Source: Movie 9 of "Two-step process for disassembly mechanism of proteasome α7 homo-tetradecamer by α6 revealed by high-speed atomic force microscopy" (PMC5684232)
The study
The authors use high-speed atomic force microscopy (HS-AFM) to watch purified human proteasome subunits in buffer. On its own, the α7 subunit self-assembles into a double ring: two stacked rings of seven α7 each (14 copies). They test how single α6 subunits interact with it.

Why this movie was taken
It follows an α7 double ring in the presence of α6 at single-molecule level. Wild-type human proteins made in E. coli; no cells and no fluorescent markers. Colour is surface height measured by the tip: black is the low substrate, brighter orange to yellow is taller. In the paper α6 was added to 1 µM; the substrate (bare or APTES-treated mica) is not stated for this movie, but is probably bare mica. Single panel, opening with a title card. Acquired at 6.6 frames per second (about 0.15 s per frame), played at 2x; no clock is printed. Many file frames are repeats. Scale bar 5 nm (on the title card).

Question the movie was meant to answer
Does α6 interact with the α7 double ring, where, and what happens to the double ring's shape and arrangement over time?

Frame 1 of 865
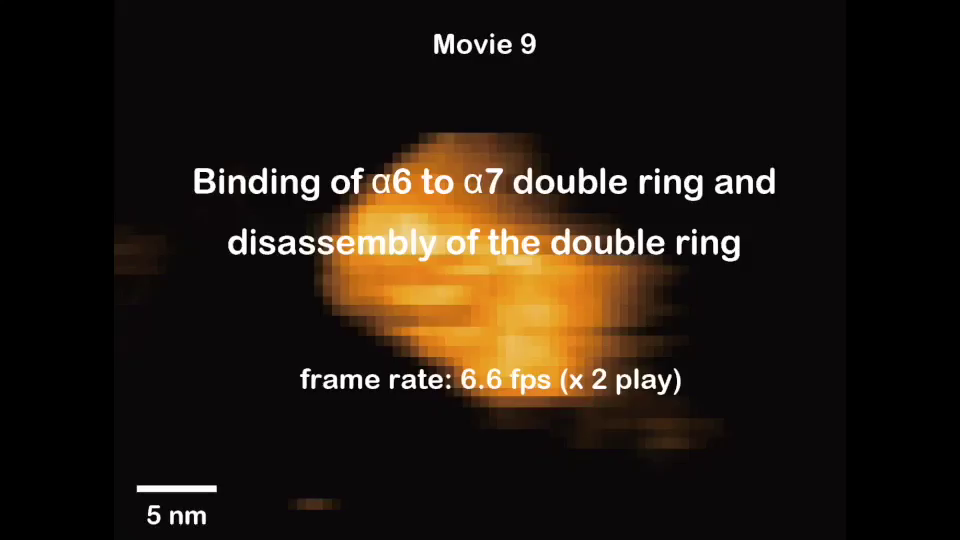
The subject is a purified α7 assembly: fourteen copies of one proteasome subunit, held as two stacked seven-membered rings by contacts between neighbours and across the ring–ring interface. In the cell, α7 normally sits once in each outer ring of the 20S proteasome, beside α6 and five other α subunits, where the ring gates substrate entry to the catalytic β rings and chaperones guide its assembly. Alone, α7 closes on itself, and its two rings touch through helices that would otherwise hold β subunits, giving an hourglass profile in the crystal (PMC4677347). The experiment asks whether free α6, its natural neighbour, can engage this homomeric assembly, at which site, and whether the α7–α7 contacts survive; the title announces binding and disassembly, but a single frame shows neither.

Here the protein is still one compact, tall mass, somewhat over 20 nm along its oblique long axis. That is about twice the roughly 9 nm stack height reported for an α7 double ring by AFM (PMC6539845), so tip broadening must be large, or the rings are not tightly stacked. Two taller regions, at opposite ends with lower protein between them, and the absence of a clear central pore would fit a double ring lying on its side, each ring seen edge-on, though the lettering hides part of it. A shallow waist would then be expected even in an intact particle. Streaks across it probably reflect movement during scanning. Low, faint material nearby could be loosely adsorbed α6, but its identity cannot be assigned.

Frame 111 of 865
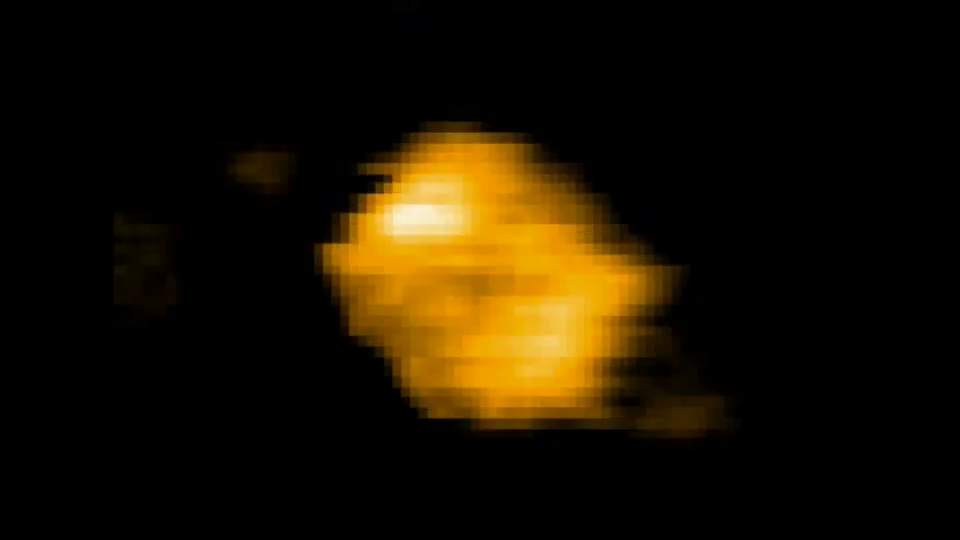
The α7 assembly is still holding together as one connected body, so neither subunit loss nor ring separation has happened yet. It is not rigid or firmly anchored, however. For roughly the first 2 s after the title fades it is long, low and nearly smooth, and one side is briefly indented; then it shortens from about 22 to 19 nm while both halves grow taller. Rings drawing together, or the particle rolling more upright on the substrate under the scanning tip, would fit this change.

Two high regions still flank lower protein, which fits two rings on edge with their interface between them, although a tilted ring with a blurred pore is also possible. One end now carries a distinctly taller spot. An α6 molecule sitting there could add that height, but so could a tilted ring; it was absent moments earlier, so binding needs it to persist. The low material beside the opposite end recurs and is near single-subunit size, making it a candidate α6; the other faint patches come and go, like weakly adsorbed protein.

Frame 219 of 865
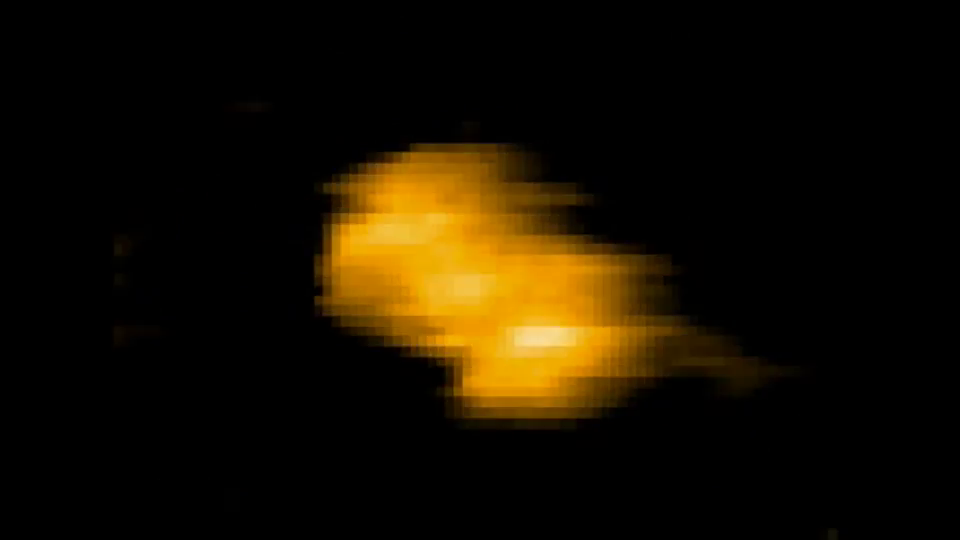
The α7 assembly is still in one piece, but the junction between its rings alternates between open and filled. In about a quarter of the scans the two halves look like separate lobes joined by a waist, with a V-shaped notch in one flank. In rather more of them tall protein fills the middle, for one to four scans at a time at first (0.15–0.6 s), and the notch then fills only in some of those scans. The opposite flank indents only late, as the filled state becomes more frequent. Weakening at the ring–ring interface would let the rings hinge this way, though a roll that exposes the existing groove could look similar.

An α6 molecule visiting the interface is one possible source of the tall protein; α7 tilting upward is another, and binding is not resolved. A separate experiment in this series, titled as α6 binding to and leaving this cleft, shows a comparable V-shaped opening that is briefly occupied. The tall spot at one end lingered with fluctuating height but no longer stands out, which argues against a stably bound α6 there. The low candidate α6 beside the opposite end comes and goes and now trails from it, without visible incorporation.

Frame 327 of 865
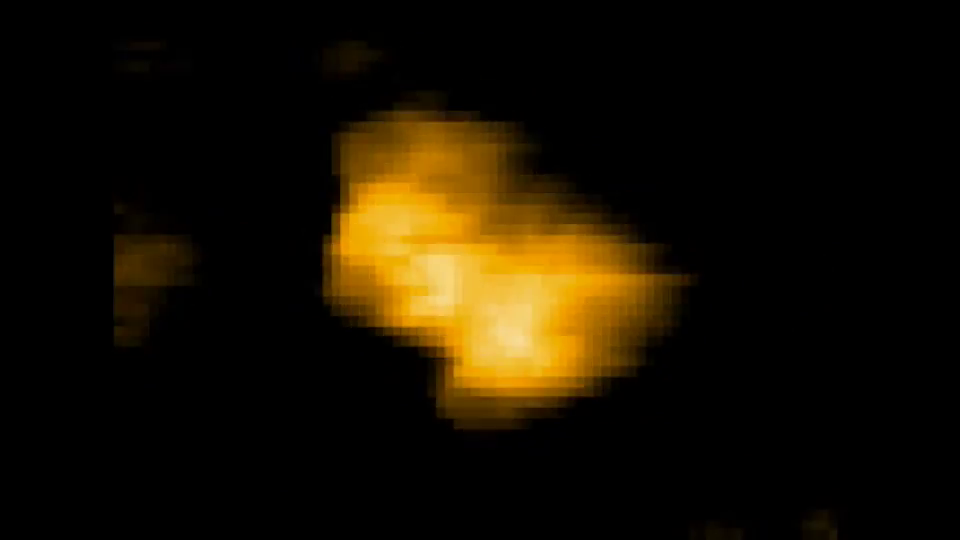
The α7 assembly is flexing rather than coming apart, and protein now occupies its interface about half the time. Soon after the interval begins, a tall mass sits at the interface for eight scans in a row, about 1.2 s, becoming the highest point of the particle. It then disappears and a low groove is exposed between two high bands, as expected for two rings on edge. Two further fillings of about six scans each follow, with the groove reappearing between them, and the notch on one flank reopens. The indentations are therefore reversible, and rocking or hinging between rings that still hold together would explain them.

The longest filling lasts too many scans to be a single tip disturbance, and it fits α6 held briefly in the cleft. α7 tilting up as the particle rocks could do the same, and no single α6 is resolved arriving. A low shelf also persists at one end and has widened, probably a ring tilting down or protein lodged beside it. Another low patch, possibly adsorbed α6, becomes steady nearby without joining. No subunits visibly leave.

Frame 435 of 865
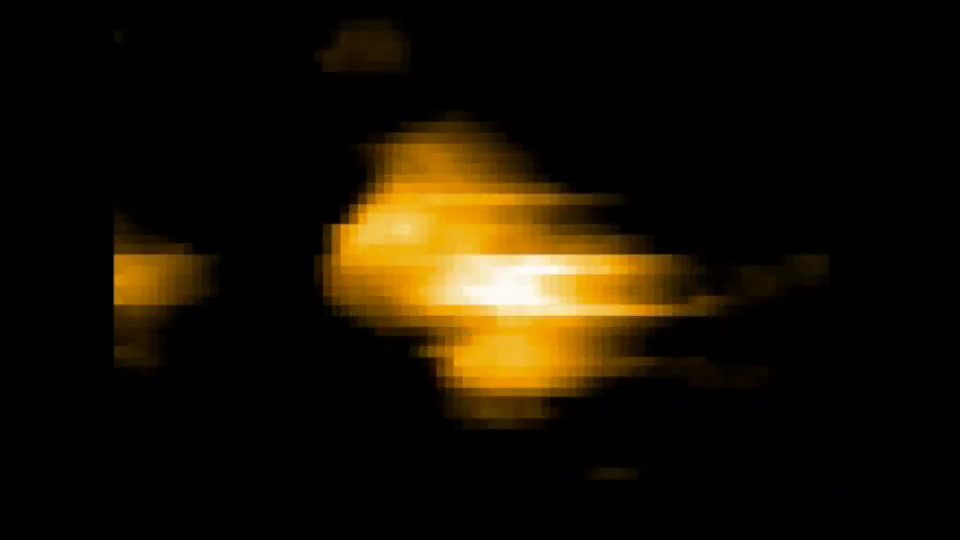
The α7 assembly is still one connected body, and its interface stays occupied: in about half the scans the middle is as tall as the halves or taller, and a deep groove never opens. A shallow groove shows early, then tall protein returns beside it and bridges the halves, and late in the interval the bridge becomes continuous. A spike lasting a single scan line, probably milliseconds, came and vanished, and now a much taller peak spans several lines and trails sideways. An α6 molecule at the interface, held loosely enough for the tip to drag it, would fit, as would α7 levered upward as the rings hinge. This last rise is suspect, because a separate patch off to the side brightens in the same scan lines, but the broad, untrailing bridge just before it is not.

The recurrence near the interface strengthens it as the candidate α6 site, without proving binding. The waist deepened, smoothed and reopened, again reversibly, and the low shelf at one end narrowed to a taper, more like a tilting ring than lost subunits. The nearby low patches have not joined.

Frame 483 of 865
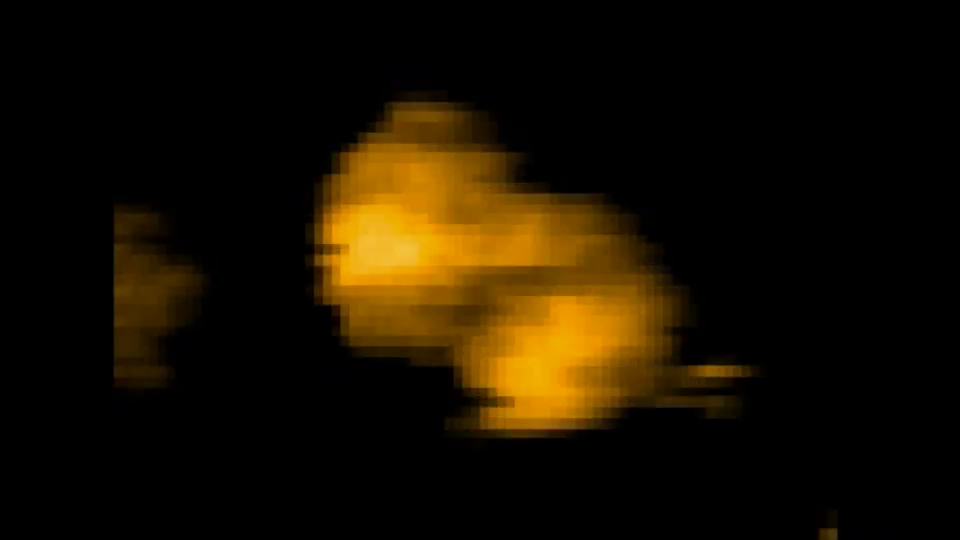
The α7 assembly spends most of this interval with protein bridging its interface, then opens abruptly. The middle is as tall as the halves in most scans, in two long stretches of up to about 1.8 s (the first beginning just before the interval), longer than any bridge so far. Then, in one scan, it empties: a broader low cleft runs between the two high lobes, still floored by lower protein on one flank. This would fit α6 residing in the cleft and leaving it, or rings that rock closed and hinge open; earlier grooves closed again, so the cleft needs to last before it counts as a crack.

The trailing peak vanished, but in the very next scan a compact tall peak stood beside the interface at the notched flank while the separate patch stayed low, so tip disturbance does not explain it well; α6 or a raised α7 does. A later peak nearer one end, and a single-line spike after it, rose together with that patch and remain doubtful. Faint streaks beyond one lobe suggest mobile protein, but no loss of α7 is resolved.

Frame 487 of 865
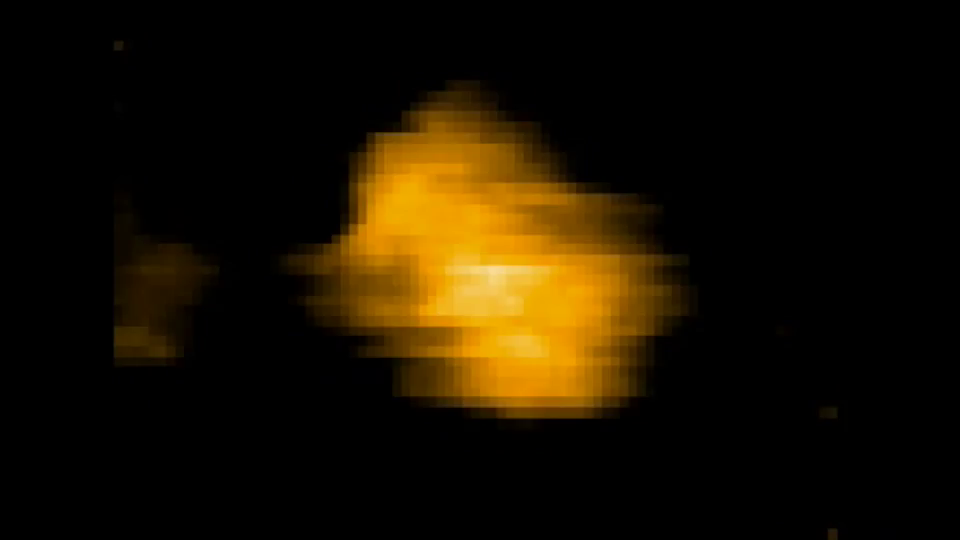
The α7 assembly has closed its cleft and rearranged as a whole within about two scans, roughly 0.3 s, so the opening was another reversible excursion and not a lasting crack. The cleft first narrowed as protein bridged the two lobes. The tallest point then left the end lobe and appeared over the former cleft, while lower protein spread into the notch on one flank, leaving a shorter, broader body. Rings rocking or sliding against each other at a loosened interface could produce all three changes together, and the ragged flanks suggest protein moving during the scan.

An α6 molecule held at the interface could also supply the central height. This rise is more credible than the earlier peak because the separate patch stayed low in the same scan lines, making a tip disturbance less likely. Still, no α6 is seen arriving, α7 tilting upward remains possible, and no subunit is resolved leaving.

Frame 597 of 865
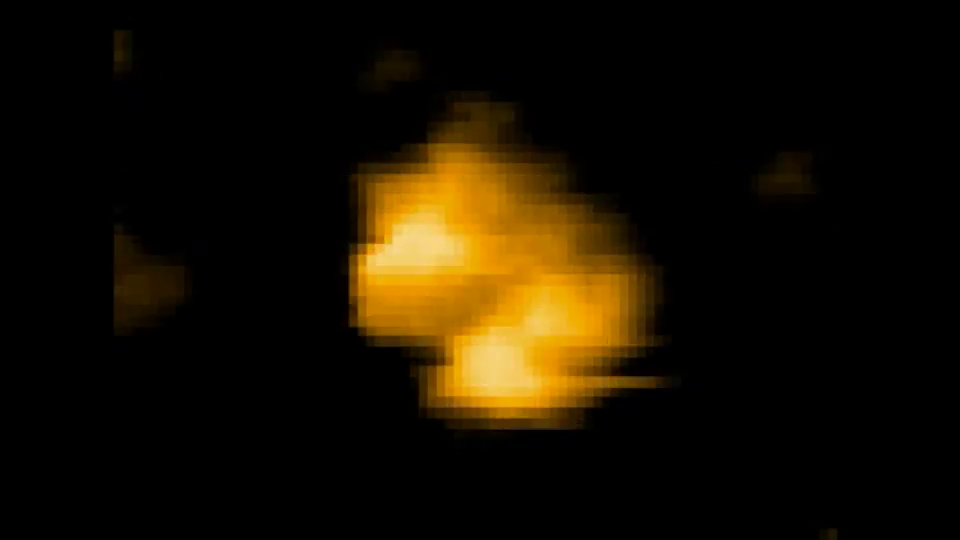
The α7 assembly lost its bridge and has swung to a two-banded state that is starting to look settled. Over most of the interval the interface was still filled in about half the scans, as before, with one flank staying notched. Then the whole middle rose sharply once, dropped, rose again on one side, and emptied. For the last 2 s a groove has lain between the halves in nearly every scan, floored by protein, and the middle has not again stood as tall as both lobes. Rings on edge, hinging at an interface that stretches but holds, would fit; if the bridge was α6, it has left or moved.

The recurring bridge keeps the interface as the candidate α6 site, since tall protein there came and went without the body breaking. The sharpest rise is weak support, however, because patches on both sides streaked in nearly the same scan lines. A later compact peak stood beside the groove on the less notched flank for one scan, followed by two ragged scans. One half now shows two peaks beside the groove; these could be exposed α7 subunits or α7 with a bound α6, which height alone cannot distinguish. The low shelf at the far end persists, and no α7 loss is resolved.

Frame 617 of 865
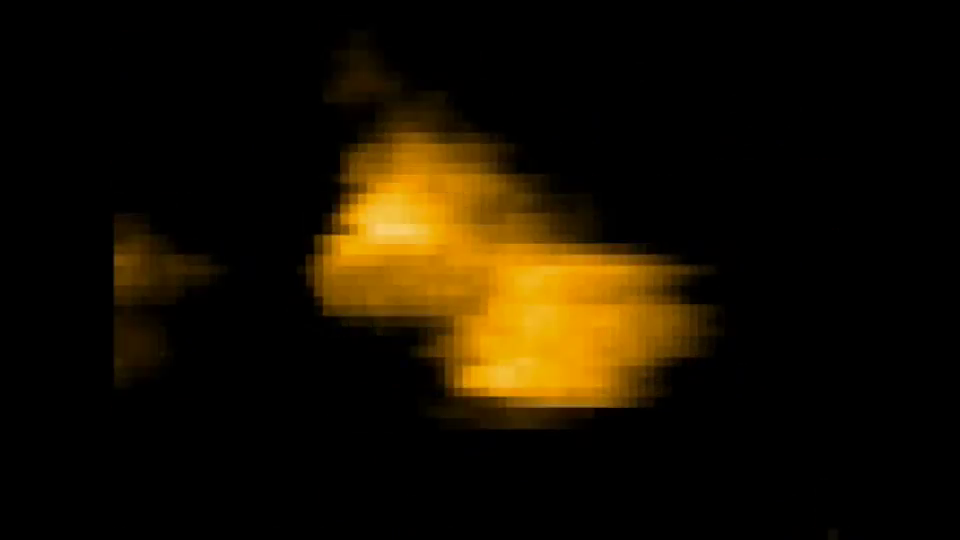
The two halves of the α7 assembly have moved apart sideways while staying joined. Over the last three scans, about 0.45 s, notches cut in from both flanks as one half moved one way and the other half the opposite way by nearly 2 nm, which whole-image drift would not produce. Two rings sliding or hinging at a weakened ring–ring interface would fit, although comparable offsets appeared for single scans earlier and openings have closed again. In cryo-EM of α7 without α6, some double rings are already offset by about 1.1 nm or hinged open at one side (PMC8123668), so such motion does not by itself require α6.

Before the slide, tall protein filled the middle and bridged the halves twice, each time for a single scan, then dropped. The neighbouring patch did not brighten with it, so an α6 visit or α7 tilting upward is more plausible than a tip disturbance. The displaced half then lost its peaks and became broader and lower, as if tipping onto the substrate. Its ragged edge is partly suspect, since that patch also stretches in the same lines. The paired peaks merged and re-formed, arguing against a fixed α6 there. No α7 is seen leaving.

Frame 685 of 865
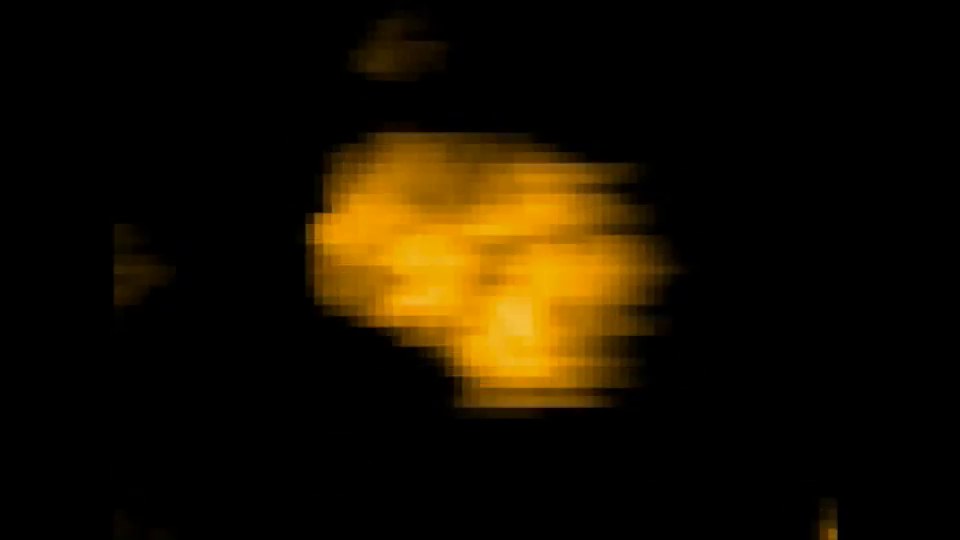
The α7 assembly passes from an offset body to two halves standing clearly apart. The offset went away for several scans, then returned and was held for about 2 s, so it is a real, if temporary, state, as expected if two rings can slide or hinge at a loosened ring–ring interface without letting go. Then, for about 1.5 s, the flank that had so far stayed mostly filled emptied in nearly every scan, leaving the halves joined by low protein and their centres about 11 nm apart, against 10 nm in the early open states. This is the longest wide opening so far.

Bridges still formed, but only for one scan at a time: a very tall, compact one early in the interval at the interface, and lower ones later. The neighbouring patch stayed low during the tallest, so an α6 visit or α7 tilting up is likelier than a tip disturbance.

In the last scan protein fills the emptied flank and the body becomes broad and compact, with several peaks around a small low spot near the former interface. This could be a ring tipping toward the tip and exposing its pore, or α7 contacts loosening with α6 among them; one streaky scan cannot decide. The low patch beyond one end had been there before, so it is not evidence of α7 release.

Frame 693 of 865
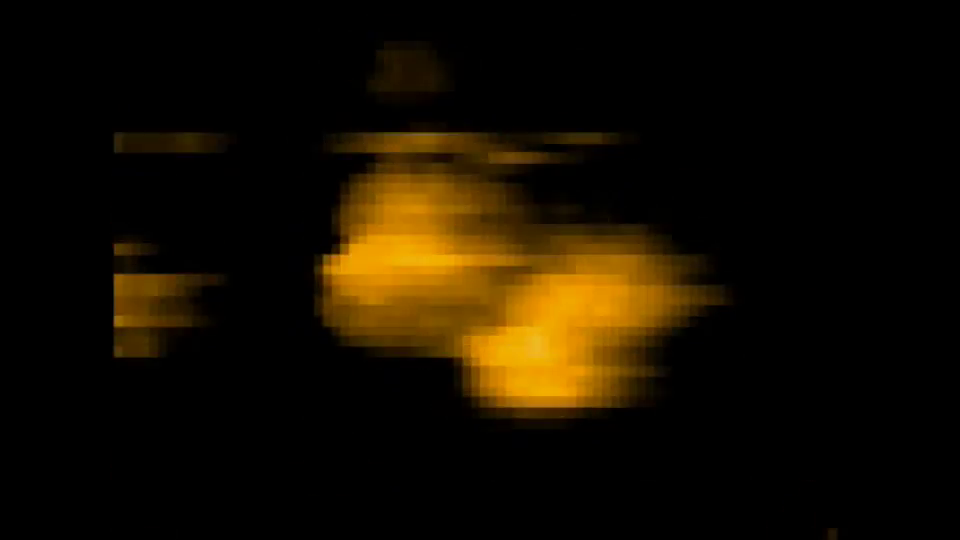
The α7 assembly has let its two halves move apart again, over about four scans (roughly 0.6 s), and they are now joined only by low protein. After the compact body loosened, a tall bridge covered one half and its side of the interface for a single scan. In the next scan the recently filled flank had emptied, and notches now cut in from both sides. Hinging or sliding at a weakened ring–ring interface fits best, with the bridge being α6 or α7 briefly tilted up. The cluster of peaks around a low spot lasted only one scan, so my suggestion of an exposed pore is now weak; a partly closed interface is simpler.

The halves now differ: one stays tall and compact, while the other has sunk and blurred, as if its ring is tipping over or its α7 contacts are loosening. The neighbouring patch has grown and risen, which could be mobile α6 or released α7, but it was already there and no transfer is seen. Streaks beyond the sunken half share lines with a streak at that patch's side, so a tip disturbance is possible.

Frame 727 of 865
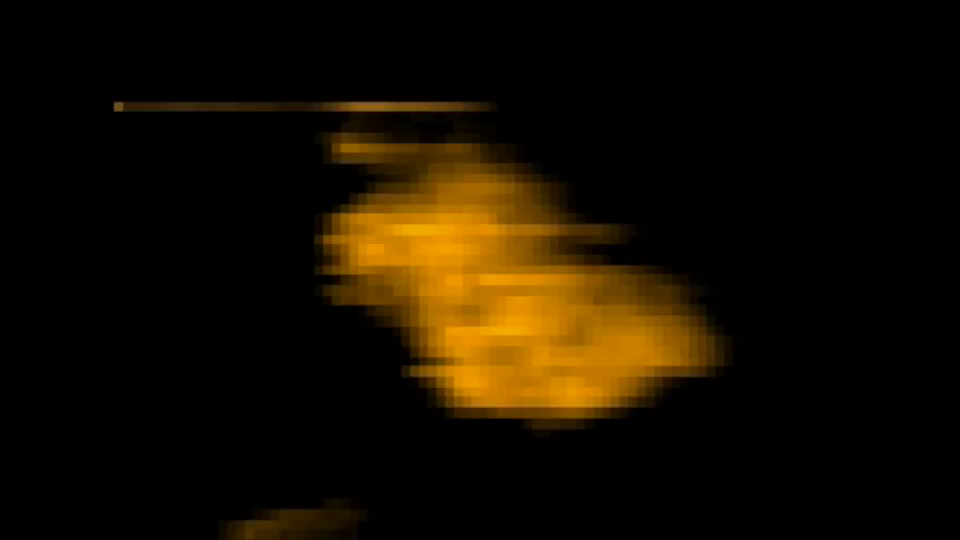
The α7 assembly stays widely open for about a second, its halves as clearly apart as at any time so far, and it then changes shape without closing fully. While the halves are apart, only low protein links them, apart from brief tall strips or a bridge lasting one scan each. A separate piece of protein then appears just beyond the sunken half and is gone by the next scan. It could be α6 visiting or an α7 subunit lifting out, but faint material was already there, so release is not shown.

The cleft then shallows for a scan and both halves stand tall, but the middle stays well below them in most scans. The sunken half therefore recovered, so my suggestion that its ring was collapsing was premature. The assembly pinches at the waist again, and now the other half has spread into a lower, broader face with several small peaks and shallow dips. That would fit its ring tipping toward face-on, or its α7 contacts loosening, perhaps with α6 among them; it has lasted only one scan.

The patch to the side, steady for most of the recording until now, vanished early. That fits mobile adsorbed protein better than α7 accumulating there.

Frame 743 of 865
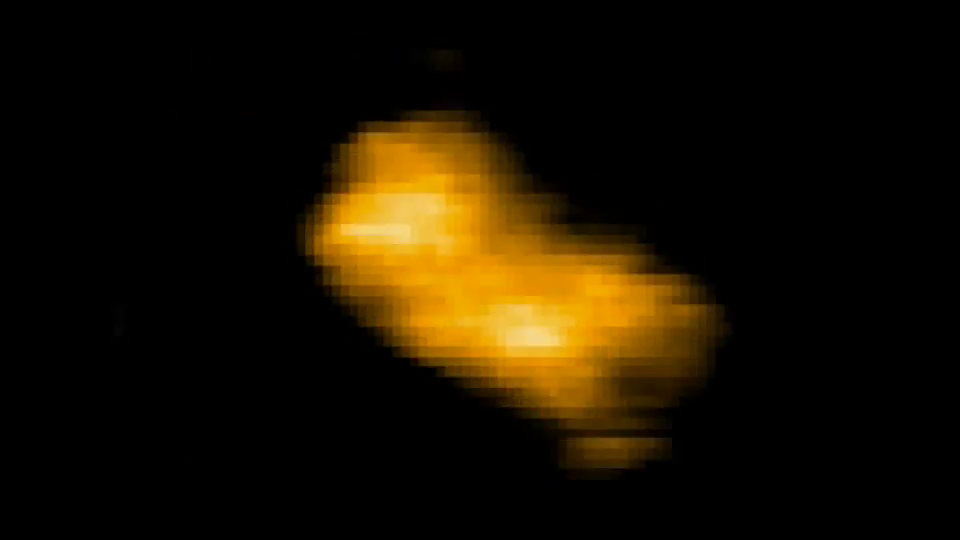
The α7 assembly is hinging on one side rather than pulling straight apart. Within one scan the spread half regained a smooth, compact top, so my suggestion that its ring was tipping face-on or its α7 contacts were loosening is now weak. The waist blurred, then notches cut in from both flanks. Protein refilled one flank while the other stayed open, as if the two rings swing about a remaining contact at their interface.

Now much of the body has risen, with two much taller peaks, one on each half, the second close to the interface. Both are compact and span several scan lines, unlike the single-line spikes just before, so they are more credible as protein standing up: α6 bound or visiting, or α7 levered upward. The general rise suggests that the whole particle may have lifted or been tracked differently.

The outer end of one half has meanwhile dropped, and a low piece lies just beyond it, nearly separate. It could be a displaced α7, an α6, or a ring edge tilting down; one scan cannot show release.

